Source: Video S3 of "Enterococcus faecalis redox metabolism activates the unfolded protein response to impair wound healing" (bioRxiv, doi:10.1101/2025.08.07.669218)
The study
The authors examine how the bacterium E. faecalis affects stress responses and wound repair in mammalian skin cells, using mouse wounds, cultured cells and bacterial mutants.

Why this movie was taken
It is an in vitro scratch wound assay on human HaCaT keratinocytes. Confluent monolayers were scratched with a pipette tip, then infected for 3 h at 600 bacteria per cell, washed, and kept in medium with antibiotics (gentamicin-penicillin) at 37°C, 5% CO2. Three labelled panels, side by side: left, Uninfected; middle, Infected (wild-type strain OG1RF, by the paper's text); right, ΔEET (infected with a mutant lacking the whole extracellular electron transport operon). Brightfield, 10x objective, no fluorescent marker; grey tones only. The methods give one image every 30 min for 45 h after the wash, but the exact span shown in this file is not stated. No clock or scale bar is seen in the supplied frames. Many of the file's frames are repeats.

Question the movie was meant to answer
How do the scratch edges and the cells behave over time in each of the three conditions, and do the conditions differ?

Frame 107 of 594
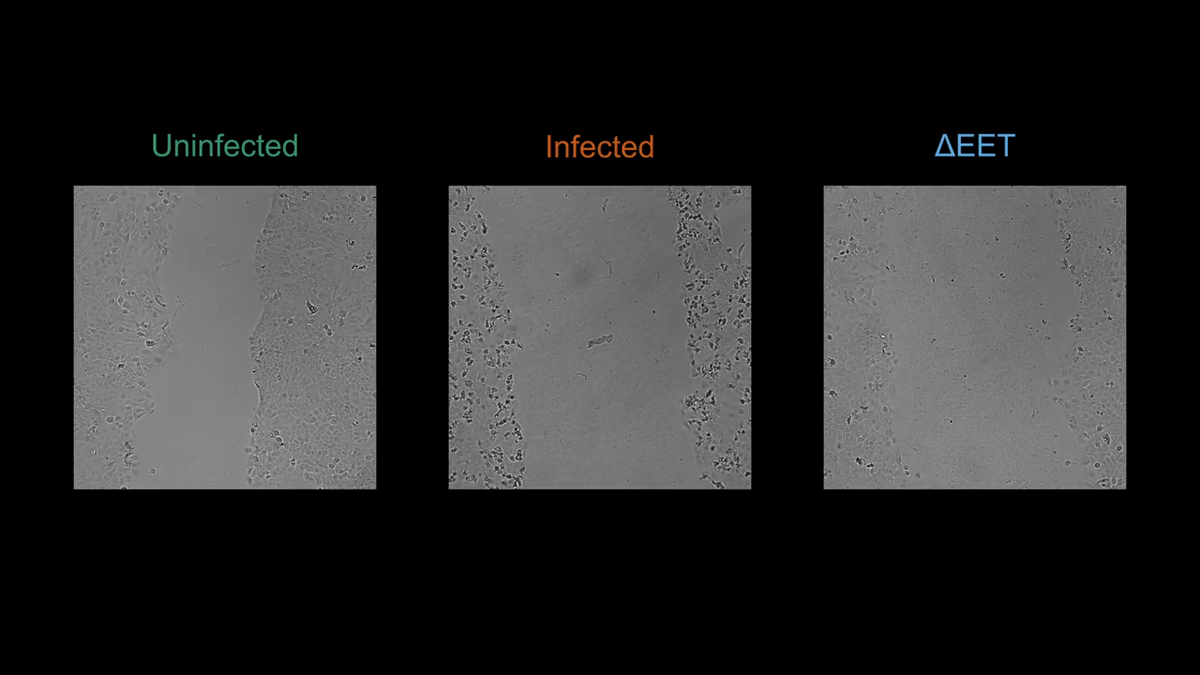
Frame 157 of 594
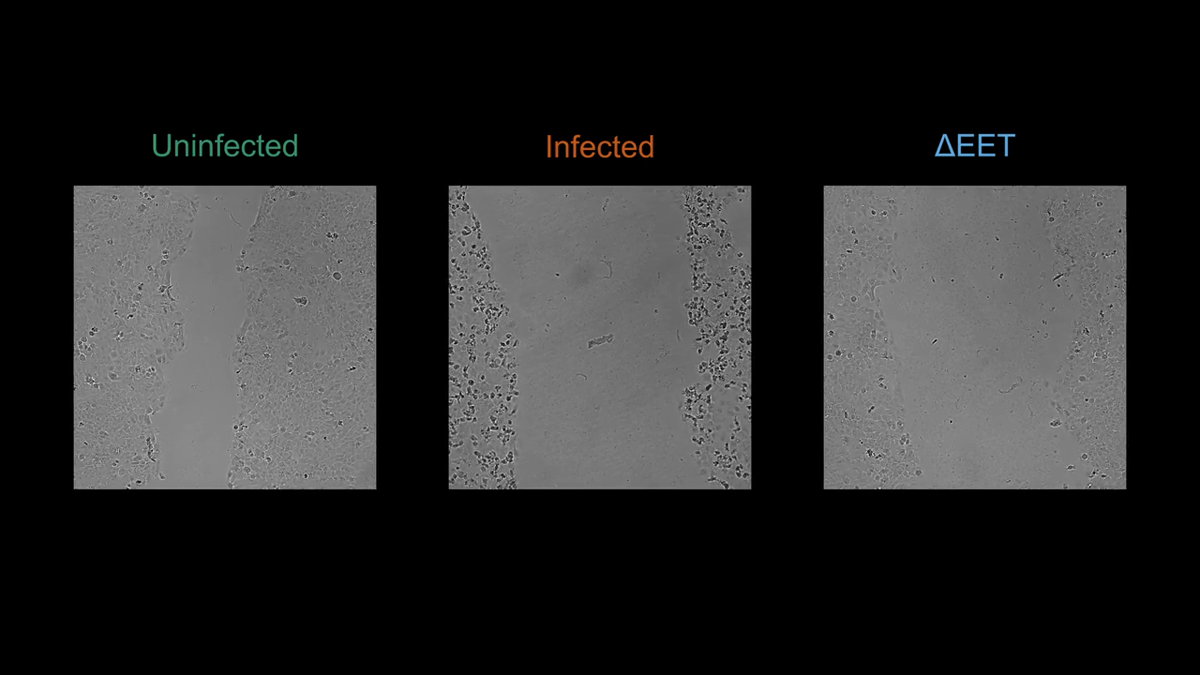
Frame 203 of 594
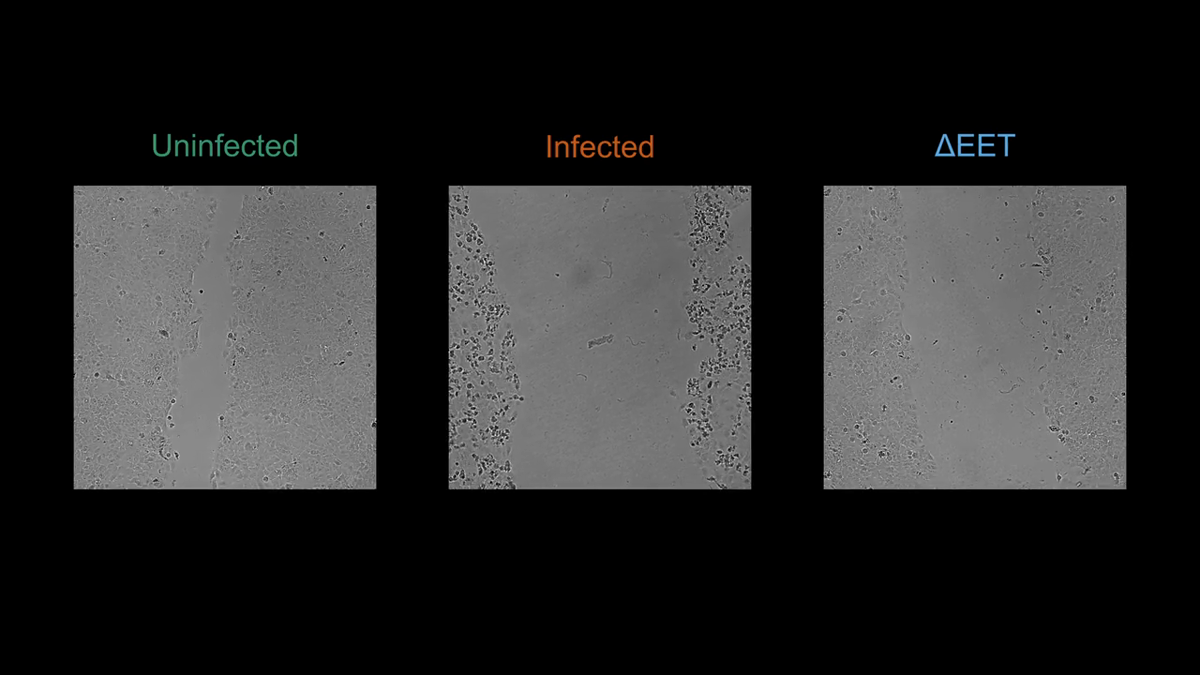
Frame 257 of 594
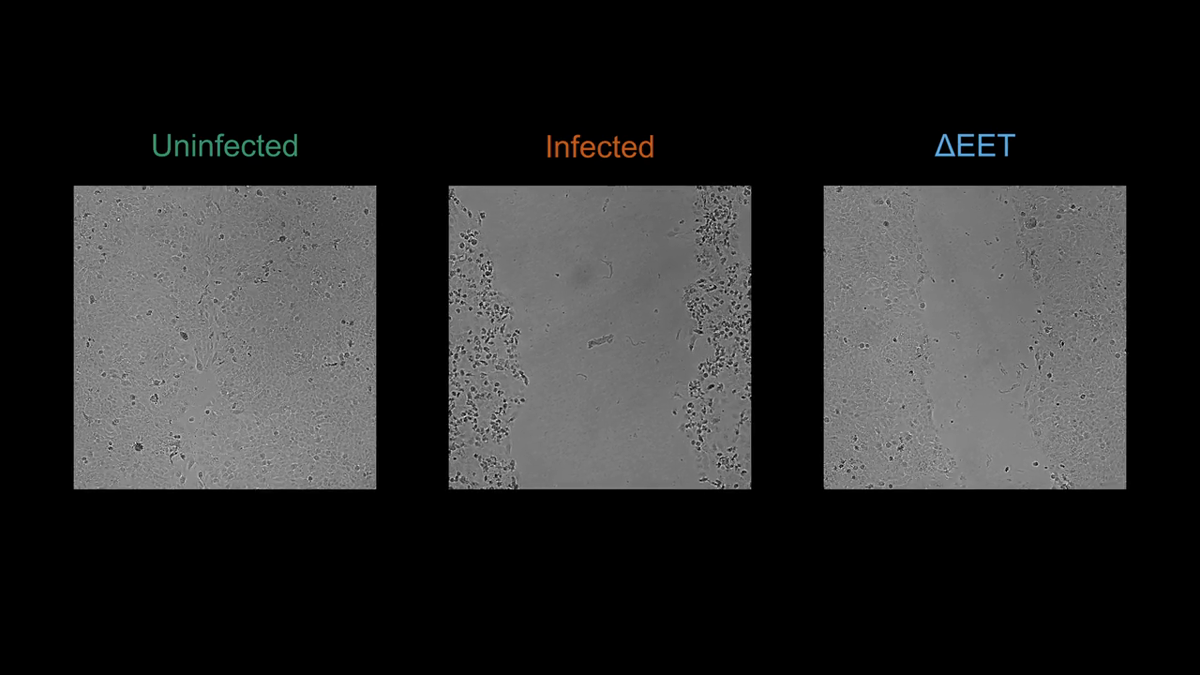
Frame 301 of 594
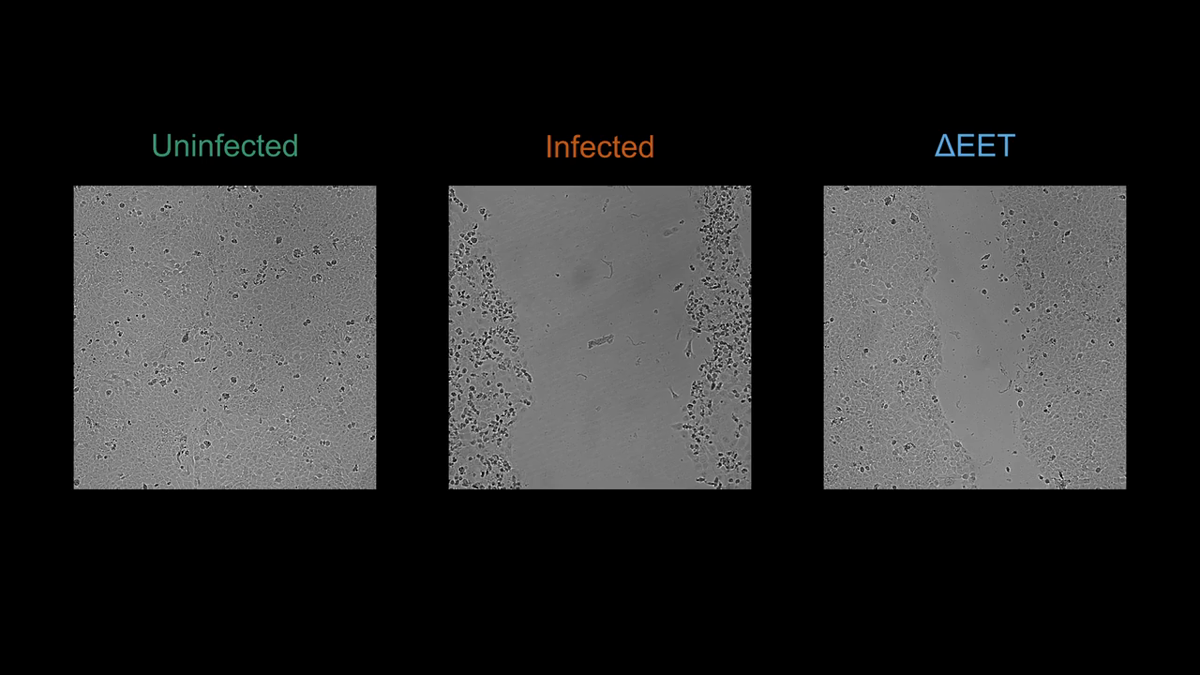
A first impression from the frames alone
Stationary thread-like objects appear late in the bacteria-exposed gaps. Seen: short curved threads absent from the early ΔEET gap appear one after another (faint ones around frames 95 to 103, a long curled one around 146 that looks longer by 155 to 157, more by 172 to 189) and then keep their place. Small curved marks also become visible in the upper wild-type-infected gap by about frame 157. I see no comparable threads in the uninfected gap. Inference: they could be chains or aggregates of E. faecalis growing on the substrate despite antibiotics, shed cell fibres, matrix strands, or debris that settled. Known: E. faecalis grows as chains and can show antibiotic tolerance. If bacterial, the injury stimulus would not end at the wash.

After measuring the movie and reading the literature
Threads land, and stay only where bacteria were
The main curled thread in the mutant-exposed gap arrives at nearly full size rather than growing, and similar threads occur without bacteria but do not stay in place there, which suggests settled debris, although nothing was labelled.

No stain, killed-bacteria well or record of medium motion exists here, so what the threads are and why they stay cannot be tested from these movies.

A scratch leaves a strip of bare plastic between two keratinocyte sheets. The first reader saw threads appear late in the ΔEET strip, stay, and apparently lengthen, saw none in the uninfected well, and asked whether bacteria, cell fibres or settled debris were responsible.

The stationary threads are real. The prominent curled one is absent at frame 137 and complete at 149, with a cross-fade at 143. It then measures 20-24 pixels to frame 275, about ten hours at the inferred half-hour interval; the seeming growth is a second piece landing beside it. All three ΔEET objects traced arrive in about one step, though one is later lost. That is landing. Not every object is so clean: a wild-type thread builds over three to four images, and a WT+DMSO object goes from 18 to 53 pixels, probably by a second strand joining. The paper's time-kill panel shows almost no culturable bacteria in the supernatant by 24 h, but attached bacteria were not tested.

The control claim is wrong. The uninfected gap holds similar threads between frames 77 and 155, in a different place from image to image, and three bacteria-free panels of Video S5 show a few. The wild-type gap has one from the start. So threads as such do not need bacteria.

What differs is persistence. New elongated objects lasted at least six images in 88 of 116 cases in exposed gaps and 6 of 36 in bacteria-free gaps. In the main movie: ΔEET 20 of 20, wild type 4 of 4, uninfected 0 of 3. These counts include granular clumps on one side and rounded cells on the other; 26 of the 36 controls come from two peroxide wells, and an earlier detector found 0 of 5 long tracks in ΔEET. By unblinded eye, all ten exposed panels hold long-lasting threads or strands, while about seven clear control threads in four of eight panels never outlast three images. Some exposed threads pivot.

My reading is that debris lands everywhere but is retained where bacteria had been. The finer grain on exposed floors would fit bacterial residue, but retention by it is a guess: bacterial strands that resettle, heavier threads or stiller medium remain possible. The nearest paper opened covers adherence and persistence of this bacterium in the same cells, not the gap floor. I found no mention of the threads in the source text searched or in Figures 2, 3 and S3; Figures 1, 4, S2 and S4 were not opened. Both strains show it, so it does not bear on the electron-transport conclusion.

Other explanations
1. E. faecalis chains growing in place despite antibiotic: against, the named thread is complete within about one step and keeps 20-24 px for ~10 h; threads without bacteria; supernatant CFU falls from ~10^7 per ml at 4 hpi to ~10^2 at 6 and about none at 24 (Fig S3D; attached bacteria not tested). For: the WT+DMSO 18 to 53 px and WT 14 to 23 px cases are not individually excluded. 4% for the named thread.
2. Pre-formed bacterial mats or bacteria-DNA strands that detach and resettle, in exposed wells only: fits grainy clumps, and the 120 objects already present early in exposed panels against 17 in controls (includes grain); does not explain uninfected threads. 20% for a substantial share.
3. Different thread type or weight, or different medium motion between wells, without a sticky floor: untested. 30%.
4. More cell death sheds more material: may raise supply; tunicamycin and H2O2 wells without bacteria showed no long-lasting clear thread by eye. 10%.
5. Codec artefact: smoothing patches occur, but thread shape persists for 20 or more images and the mobile threads are sharp. 2%.

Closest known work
Nearest: PMC9017951 (opened, passages): same bacterium, HaCaT and antibiotic pair; reports adherence to keratinocytes, intracellular persistence and enterococcal chains. Left as new: thread persistence on the bare gap floor of exposed scratches, seen in both strains. PMC5007671 (opened, passages): a pneumococcal adhesin binds keratin-10 and DNA; other species, no debris capture. PMC4490561 (opened, passages): apoptotic string-like protrusions; the beaded form was not found in squamous epithelial cells, so a weak lead for thread source. PMC9648955 (opened, passages): E. faecalis biofilm depends on extracellular DNA. PMC8230121 (opened, passages): infected keratinocyte scratches retract; no matching threads in passages read. PMC5080383 (abstract in search only): E. faecalis pili bind host fibrinogen.

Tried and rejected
First detector counted cells once the uninfected gap closed (544 objects in the last block). Second missed the named ΔEET thread, with 0/5 long tracks there; hand tally of >=6 further images was 16/68 exposed against 0/67 control, same direction but not relied on. Third caught more ΔEET tracks but included grain clumps, rounded cells and texture. Fourth printed only in part, so its gallery was read by eye, unblinded; its totals and Fisher test were not seen. Granular carpet rolling up into threads: grain falls in ΔEET (2.4 to 1.2) and upper WT (1.9 to 1.2) but not the lower WT window (1.4 to 1.2, mostly flat); codec smoothing leaves this undecided.

